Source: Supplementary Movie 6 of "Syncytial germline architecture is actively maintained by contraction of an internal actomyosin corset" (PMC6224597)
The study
The authors film the gonad of living adult C. elegans hermaphrodites, where germ cells sit around a shared central cytoplasm, the rachis, and each opens into it through a rachis bridge. They use laser cuts, gene knockdown, drugs and modelling to ask what mechanical forces act in this tissue.

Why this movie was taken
It is one of several laser cuts made at different places and in different directions. Here a line is cut across germ cell membranes, which stand orthogonal to the rachis surface, along the distal-proximal axis of the gonad. No gene knockdown or drug treatment is stated. Green is GFP::ANI-2 (anillin-2, a marker of the rachis surface and the rims of the rachis bridges); magenta is mCherry::PH (membrane marker). Worms are immobilised with levamisole. Single panel, confocal, 1 frame per second, clock printed from 0 to 59 s. The exact moment of the cut on this clock is not stated. Scale bar 5 µm.

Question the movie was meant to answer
After germ cell membranes are cut, do the shapes or positions of the rachis bridges change or stay the same, and does this depend on distance from the cut?

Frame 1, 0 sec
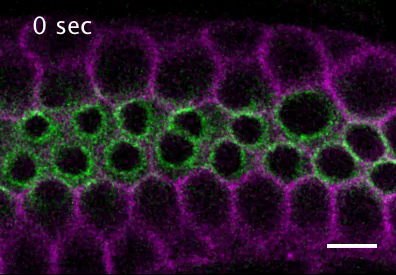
The adult gonad is a syncytium: germ cells surround the rachis, a shared cytoplasm, and each opens into it through one bridge. The plane grazes the rachis surface, so bridges appear face-on as roughly round openings, mostly about 2 to 3.5 µm wide, rimmed by anillin-2 and packed in about two rows. Anillin-2 also spreads between the rims, consistent with a continuous cortical sheet covering the rachis surface. On either side, the PH marker outlines germ cell membranes, several of which meet the rachis edge at junctions between neighbouring cells.

In other work, anillin-2 stabilises these bridges, and a contractile actomyosin corset lines the rachis, its inward pull thought to be balanced by outward tension in the germ cell membranes (PMC10112912). Bridges let cytoplasm pass between germ cells and rachis, which later helps oocytes grow, so they must stay open without collapsing or over-widening. The rachis surface probably pulls on each rim, while the lateral membranes anchor it and resist. Cutting those membranes tests whether they bear tension that sets bridge shape and position, and how far any such coupling reaches.

The tissue looks intact, with no obvious gap or broken rim, though the cut time is unknown. One opening is clearly larger, about 4.5 µm along the gonad axis, and two central bridges nearly touch, so bridges already vary before any visible response.

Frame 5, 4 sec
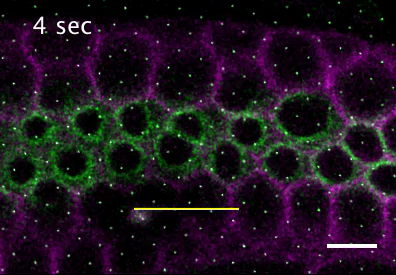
The laser is now cutting the germ cell membranes: the marked line, about 10 µm long, first appears at 3 s and runs 3 to 4.5 µm from the nearest bridge openings. It crosses two walls between neighbouring germ cells and starts just beside a third, the outer wall of the first hit cell. The 0 s view was therefore a genuine pre-cut state. By 4 s the cells along the first part of the line have lost most of their PH signal, including part of the arc facing the rachis, and a small bright spot has formed inside the first hit cell, more than 1 µm from its outer wall. The spot is probably locally damaged material. Bleaching by the cutting laser could also remove the signal, so fading alone does not prove that every wall is severed.

The bridges beside the cut keep their shape, width and spacing, as do those farther away; all have drifted together by only about 0.1 µm. If these walls had been pulling strongly on the rims, elastic recoil would probably begin within a second or so. None is visible yet, but it is early, and slower viscous relaxation remains possible.

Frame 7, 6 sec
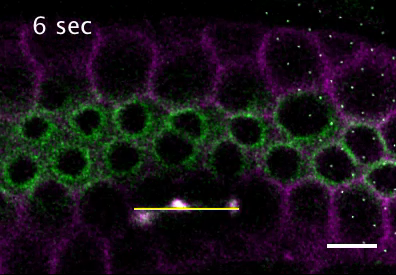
The cut is sweeping along its line and reaching one germ cell wall after another. A second bright spot appears at 5 s and a third at 6 s, near where the central and far walls meet the line. Both channels show these spots, so they are probably damaged, autofluorescent membrane rather than recruited anillin-2. The far wall still carried PH at 4 s, thins at 5 s and is gone at 6 s, so the 4 s state was only a partial cut. The match between these two spots and walls strengthens the case for real damage, though bleaching still contributes.

The rachis surface beside the cut may already be giving way. From 4 to 6 s the three bridges facing the line shift about 0.15 µm away from it, while bridges at the ends of the view move by less than 0.05 µm. The facing bridge near the far wall, longest toward the cut at first, also looks a little rounder. Both changes are close to the measurement limit, but they have the place and direction expected if the walls were pulling on the rachis. The same bridges lose anillin-2 signal on their cut-side rims; bleaching is the simplest cause, because bleached GFP::ANI-2 did not recover in other work (PMC6467243). No bridge collapses or springs away fast.

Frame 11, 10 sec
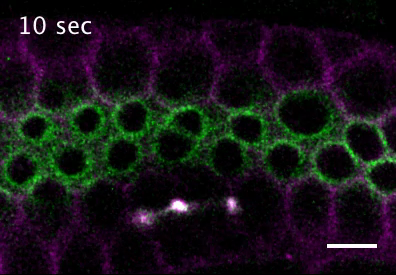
The cutting is over, with the marked line gone at 7 s, and the rachis surface facing it is moving inward, away from the cut. Between 6 and 10 s the three facing bridges shift 0.2 to 0.35 µm, against about 0.1 µm at the ends of the view. Relative to those ends, the facing bridges have moved about 0.3 µm since 4 s, their neighbours in the opposite row about half that, and distant ones hardly at all. This fall-off with distance is what release of wall tension should give and what whole-gonad drift alone would not. The speed, at most about 0.1 µm per second, is far below the roughly 0.7 µm per second reported by this study for cuts through the rachis surface itself. The walls therefore probably carry some tension, but less than the cortex, or drag slows its release. The facing bridge near the far wall has also rounded, from about 2.5 by 3.5 µm to 2.9 by 3.2 µm.

The damage spots stay bright in both channels and do not spread, with a faint strand joining two of them, as expected of fixed, damaged material. PH remains very low in the hit cells. It has also fallen by about half in walls far from the cut, probably through bleaching or a small focus shift, so PH loss alone cannot show severing.

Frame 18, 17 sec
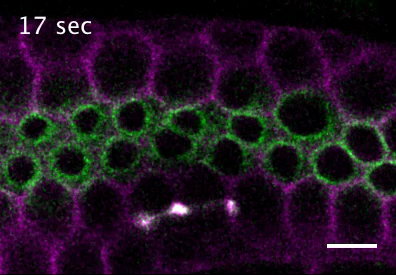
The germ cells facing the cut regain part of their membrane outlines while the rachis surface goes on easing away from the cut. From about 14 s, PH signal traces their rachis-facing arcs and the wall segments between rachis and damage spots, while the region beyond the cut stays dim. PH probes bind membrane lipid reversibly, so fresh probe probably arrives by exchange with cytoplasm and diffusion along the membrane. Unhit walls brighten too, so a small focus shift probably contributes. Part of the earlier PH loss was therefore probably bleaching, though walls may still be severed at the line.

Since 10 s the first two damage spots have moved about 0.3 µm away from the rachis, while the central facing bridge moved slightly the other way. The gap between them has grown by about 0.4 µm; beside the far wall the gain is smaller and less steady. The bridges at the ends of the view have drifted slightly toward the cut side, so the facing bridges' inward shift relative to them has risen to about 0.4 to 0.5 µm. Rachis and cut site moving apart suggests slackening of the cut walls with slow, viscous relaxation; swelling of the wounded cells could look similar. The bridges stay open, and the central facing one begins to flatten, becoming longer along the gonad axis than across it.

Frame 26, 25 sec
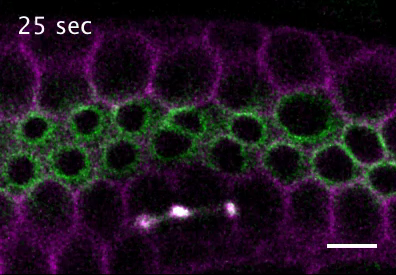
The rachis surface continues its slow relaxation away from the cut, nearly 20 s after cutting. Between 17 and 25 s the facing bridges scarcely move in the image, but the damage spots shift about 0.1 to 0.4 µm and the ends of the rachis about 0.1 µm the other way. The gap between the facing bridges and the spots therefore widens by another 0.3 to 0.4 µm, to about 0.6 to 0.75 µm more than just after the cut. The central facing bridge is now clearly flattened, about 3.35 by 2.7 µm against 3.2 by 3.0 µm before cutting. Distant bridges keep their shape. This favours walls that were pulling the rachis outward, although swelling of the hit cells remains possible.

The membranes now separate into two classes. The outer wall of the first hit cell has regained about four fifths of the PH contrast of unhit walls and looks continuous, so it was probably only bleached. The two walls under the later spots recover far less, and the rachis-side segment of the far one is already fading again. Fading after a partial return is hard to blame on the cutting laser; loss or retraction of severed membrane, or movement out of focus, fits better. The hit cells' rachis-facing outlines persist but have advanced with the bridges. The damage spots remain compact and linked by a faint strand.

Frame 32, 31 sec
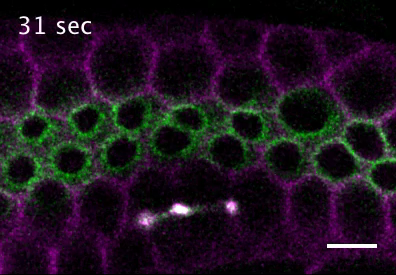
The rachis and surrounding germ cells drift together on top of the continuing separation from the cut. Between 25 and 31 s bridges over most of the view and the damage spots shift about 0.1 to 0.4 µm toward the uncut side, mostly within the last second or two. Such an abrupt, shared step is probably movement of the gonad or worm. The facing bridges move the most, 0.3 to 0.4 µm, and the spots only about 0.2 µm, so the gap between them widens by a further 0.2 to 0.25 µm. It is now 0.8 to 0.9 µm larger than just after the cut, which drift of the whole tissue would not produce. The earlier slackening therefore continues, still more than 20 s after cutting.

The facing bridges stay open, the central one flattened along with its close partner in the opposite row, while the largest and other distant bridges keep their width. Outlines of uncut germ cells change slightly, probably through a small focus shift. In the hit cells, the far wall's segment between rachis and damage spot keeps fading, while the outer wall of the first hit cell stays well marked. The hit cells do not collapse; their rachis-facing edges have moved inward with the bridges.

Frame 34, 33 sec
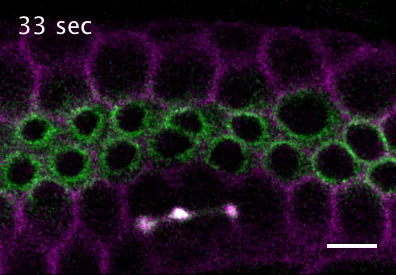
The gonad moves back the other way, and the bridges and damaged cells move with it, as expected of whole-tissue movement. Between 31 and 33 s bridges over much of the view and all three damage spots shift about 0.2 to 0.45 µm toward the cut side, reversing the step seen at 31 s. The uncut row on the far side of the rachis moves too, and bridges at one end move less, so the gonad probably also tilts or bends slightly. Over these two seconds the spots keep their distance from the facing rims to within about 0.1 µm. The separation built up since the cut, about 0.8 to 1.0 µm, survives this back-and-forth, so it is a lasting deformation rather than part of the drift.

The bridges facing the cut stay open with no clear widening. The central one has a patchier anillin-2 rim, while outlines of unhit germ cells also change, so a small focus shift is likely. A faint PH line, already present before 31 s, runs from the far damage spot away from the rachis and is probably the outer stump of the far wall. The segment on the rachis side of the same spot is now faint. A stump on one side and a fading segment on the other are consistent with a severed wall, although focus cannot be excluded.

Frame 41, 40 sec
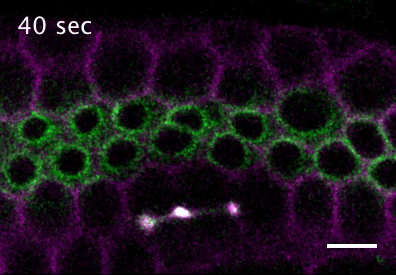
The rachis surface keeps the inward displacement gained since the cut and adds to it while the whole tissue drifts again. Between 33 and 40 s the bridges move mostly 0.1 to 0.4 µm toward the uncut side and the damage spots about 0.2 µm. The gap from the facing bridges to the spots grows by a further 0.1 to 0.2 µm, to 1.0 to 1.1 µm more than just after cutting. The shared part probably comes from slight worm or gonad movement. The one-way growth of the gap, now slower than in the first 20 s, looks like relaxation approaching its end.

The facing bridges neither tear nor close. The central one and its partner stay flattened, longer along the gonad axis, while distant bridges, including the large one, keep their shape. The PH segments of the central and far walls between rachis and damage spots have fallen to about 15% or less of the contrast of unhit walls, leaving short nubs at the rachis edge. The hit cells now look partly open to each other, which suggests that these two walls were severed and have pulled back or come apart, if they have not simply left the focal plane. The faint line beyond the far spot persists, and the outer wall of the first hit cell remains continuous.

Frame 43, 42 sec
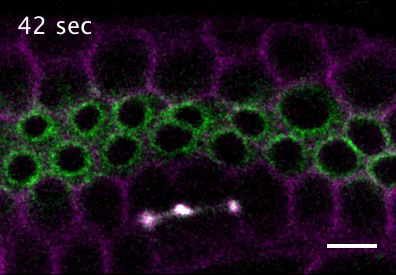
The whole tissue makes another small shared movement about 35 s after cutting, with little further response to the cut itself. Between 40 and 42 s both rows of bridges and all three damage spots move about 0.2 to 0.35 µm toward the uncut side, and the spots keep their distance from the facing rims to within about 0.15 µm. Bridges beside the cut move scarcely more than distant ones, so this step is probably gonad or worm movement, not release of wall tension. It comes on top of the earlier, local displacement: the facing bridges remain about 1.0 to 1.25 µm farther from the spots than just after the cut, and 0.65 to 0.8 µm displaced relative to the ends of the rachis.

Unhit germ cells on the far side show rounder, more closed PH outlines, which suggests a slight focus change. The hit cells' rachis-facing edge bulges toward the rachis, while the walls between them are faint beyond short nubs at that edge. The thin PH line beyond the far damage spot is still there, slanting away from the rachis. Its persistence supports an outer wall stump rather than a passing focus effect. The outer wall of the first hit cell remains well marked.

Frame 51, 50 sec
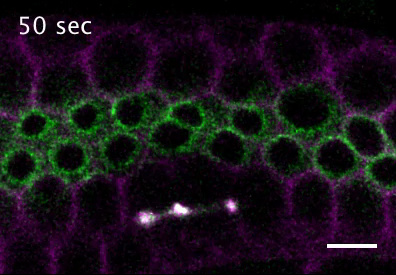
The rachis surface stays bowed inward beside the cut more than 40 s after cutting, and little is added now. Between 42 and 50 s the bridges and damage spots shift about 0.2 µm along the gonad axis, and the facing bridges another 0.1 to 0.15 µm away from the cut. One end of the view makes a similar inward shift and the other almost none, so gonad or worm movement explains most of this step. The gap between facing bridges and spots grows by only about 0.1 µm, to 1.1 to 1.3 µm above its value just after the cut. The response has therefore slowed strongly, as expected when a released tension nears a new balance.

Rim outlines and anillin-2 patches vary from second to second on both near and distant bridges, but the flattening of the central bridge and its partner persists. The walls between the hit cells are no longer detectable midway between rachis and damage spots, so the hit cells appear as one dark compartment. Their end walls persist and have moved apart by about 1 µm since before the cut, so the compartment has enlarged along the gonad axis as well as toward the rachis. That fits loss of tension-bearing walls, but swelling after wounding could contribute. The damage spots remain compact and linked.

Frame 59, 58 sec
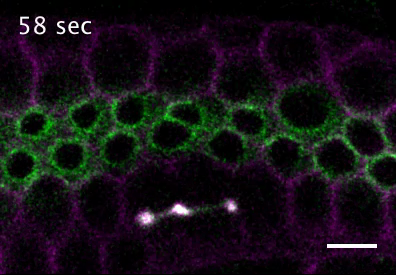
The rachis surface ends the recording displaced, not as it began: about 50 s after cutting, the two bridges nearest the cut lie about 1.2 to 1.4 µm from their starting positions. Bridges at the ends of the view moved only 0.35 to 0.6 µm, mostly shared drift, and those in between fall in a graded series. Since 50 s the change is small: the gap between facing bridges and damage spots grows by about 0.15 µm, and most bridges move by less than about 0.15 µm. This movie therefore shows a slow, distance-dependent response that is nearly complete.

The simplest reading is that germ cell walls pull the rachis outward, so that cutting them lets the contractile cortex draw it inward. Other work describes such a balance between the actomyosin corset and germ cell membrane tension (PMC10112912). Swelling of the wounded cells could push the rachis the same way, and this movie alone cannot separate the two.

The facing bridges stay open but reshaped: the central one is flattened toward the gonad axis, and the one near the far wall has become nearly round. Their cut-side rims never regained anillin-2 signal, in line with its lack of recovery after bleaching elsewhere (PMC6467243). PH has dimmed in unhit walls too, through bleaching or focus, but the end walls of the hit group are still visible while the crossed walls are not.

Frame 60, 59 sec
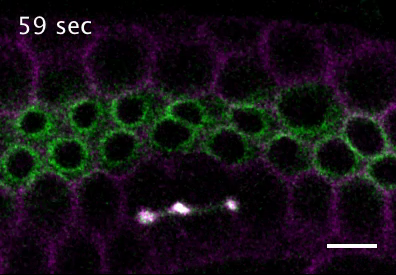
The rachis surface keeps its inward bow in this last second, so the recording ends with the bridges open but displaced beside the cut more than 50 s after cutting. The three damage spots and the bridges at one end and beside the cut move together by about 0.1 to 0.2 µm toward the uncut side, while those at the other end barely move. This matches the slight tilting or bending of the gonad seen at 33 s, so it is probably drift, not further relaxation. The gap between the facing bridges and the spots does not grow; it stays about 1.2 to 1.4 µm larger than just after the cut.

PH outlines of the unhit germ cells on the far side turn broader and fuzzier within one second, which is too fast for remodelling and suggests a small focus shift. The walls between the hit cells remain undetectable midway between rachis and damage spots, while the walls at either end of the group are still visible. The final second therefore adds no new response, but the deformation left by the cut is still in place, largest beside it and weakest at the ends of the view.

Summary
In the gonad, germ cell walls anchor the rachis surface from outside, while its cortex, a contractile actomyosin corset in other work, holds the anillin-2-rimmed bridges from within. At 0 s the tissue was intact. From 3 to 6 s the laser crossed two walls and grazed a third, leaving PH-depleted cells and three damage spots.

The bridges facing the cut began to shift away from it by about 6 s, at no more than about 0.1 µm per second. By 59 s the two nearest had moved about 1.3 to 1.5 µm, their neighbours mostly 0.8 to 1 µm and bridges at the ends of the view 0.4 to 0.7 µm. The end value is mostly drift; without it, the nearest pair moved about 0.75 to 0.9 µm. The spots hardly moved in the image, so relative to the drifting tissue they moved 0.5 to 0.8 µm the opposite way, and their gap to the facing bridges grew by 1.2 to 1.4 µm after 10 s. More than half of this was reached by 31 s.

PH returned strongly in the grazed wall, which was probably only bleached. In the two crossed walls it returned weakly, then vanished between rachis and spots by about 45 s, consistent with severing.

The walls therefore probably pull the rachis surface outward, and cutting them let it move inward slowly, on top of some gonad drift. This agrees with the reported balance between rachis contraction and germ cell membrane tension (PMC10112912).

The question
The bridges changed position, and the change depended on distance. Displacement was already graded at 10 s, clearer at 25 s and largest at the end, while the far ends mostly shared the drift. Shape changed modestly. The central facing bridge went from about 3.2 by 3.0 µm to 3.4 by 2.6 µm, longer along the gonad axis; its partner in the opposite row also flattened, and the two moved about 0.4 µm closer. The facing bridge near the far wall changed from 2.5 by 3.5 µm to nearly round, mostly within a few seconds of the cut. Distant bridges largely kept their shape.

The movie answers clearly for position and partly for shape, where focus and dimmed rims matter. The mechanical cause is only partly shown, since there is one cut, no bleach-only control, and swelling is not excluded.

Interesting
1. The hit cells enlarge: their rachis-facing edges advance, and the end walls of the group move about 1 µm apart. Lost wall tension could explain this, but so could swelling of wounded cells that push outward on their surroundings. I am confident of the movement, not its cause. Volume imaging, a leak dye and a bleach-only control would separate these.

2. The inward movement starts within seconds and then slows over tens of seconds. Cuts through the rachis surface in the same study recoil much faster, at about 0.7 µm per second. Walls may carry less tension than the cortex, strong drag may slow release, or the cortex may contract after wounding. Confidence is moderate because the drift is uneven. Drift-corrected tracking over several cuts, with and without myosin depletion, would test it.

3. Anillin-2 signal lost from the cut-side rims does not return by 59 s, although these bridges stay open. Bleached GFP::ANI-2 also failed to recover in other work (PMC6467243), so a stable, bleached pool is likelier than rim damage. Confidence is moderate. Bleaching a rim without cutting would help.

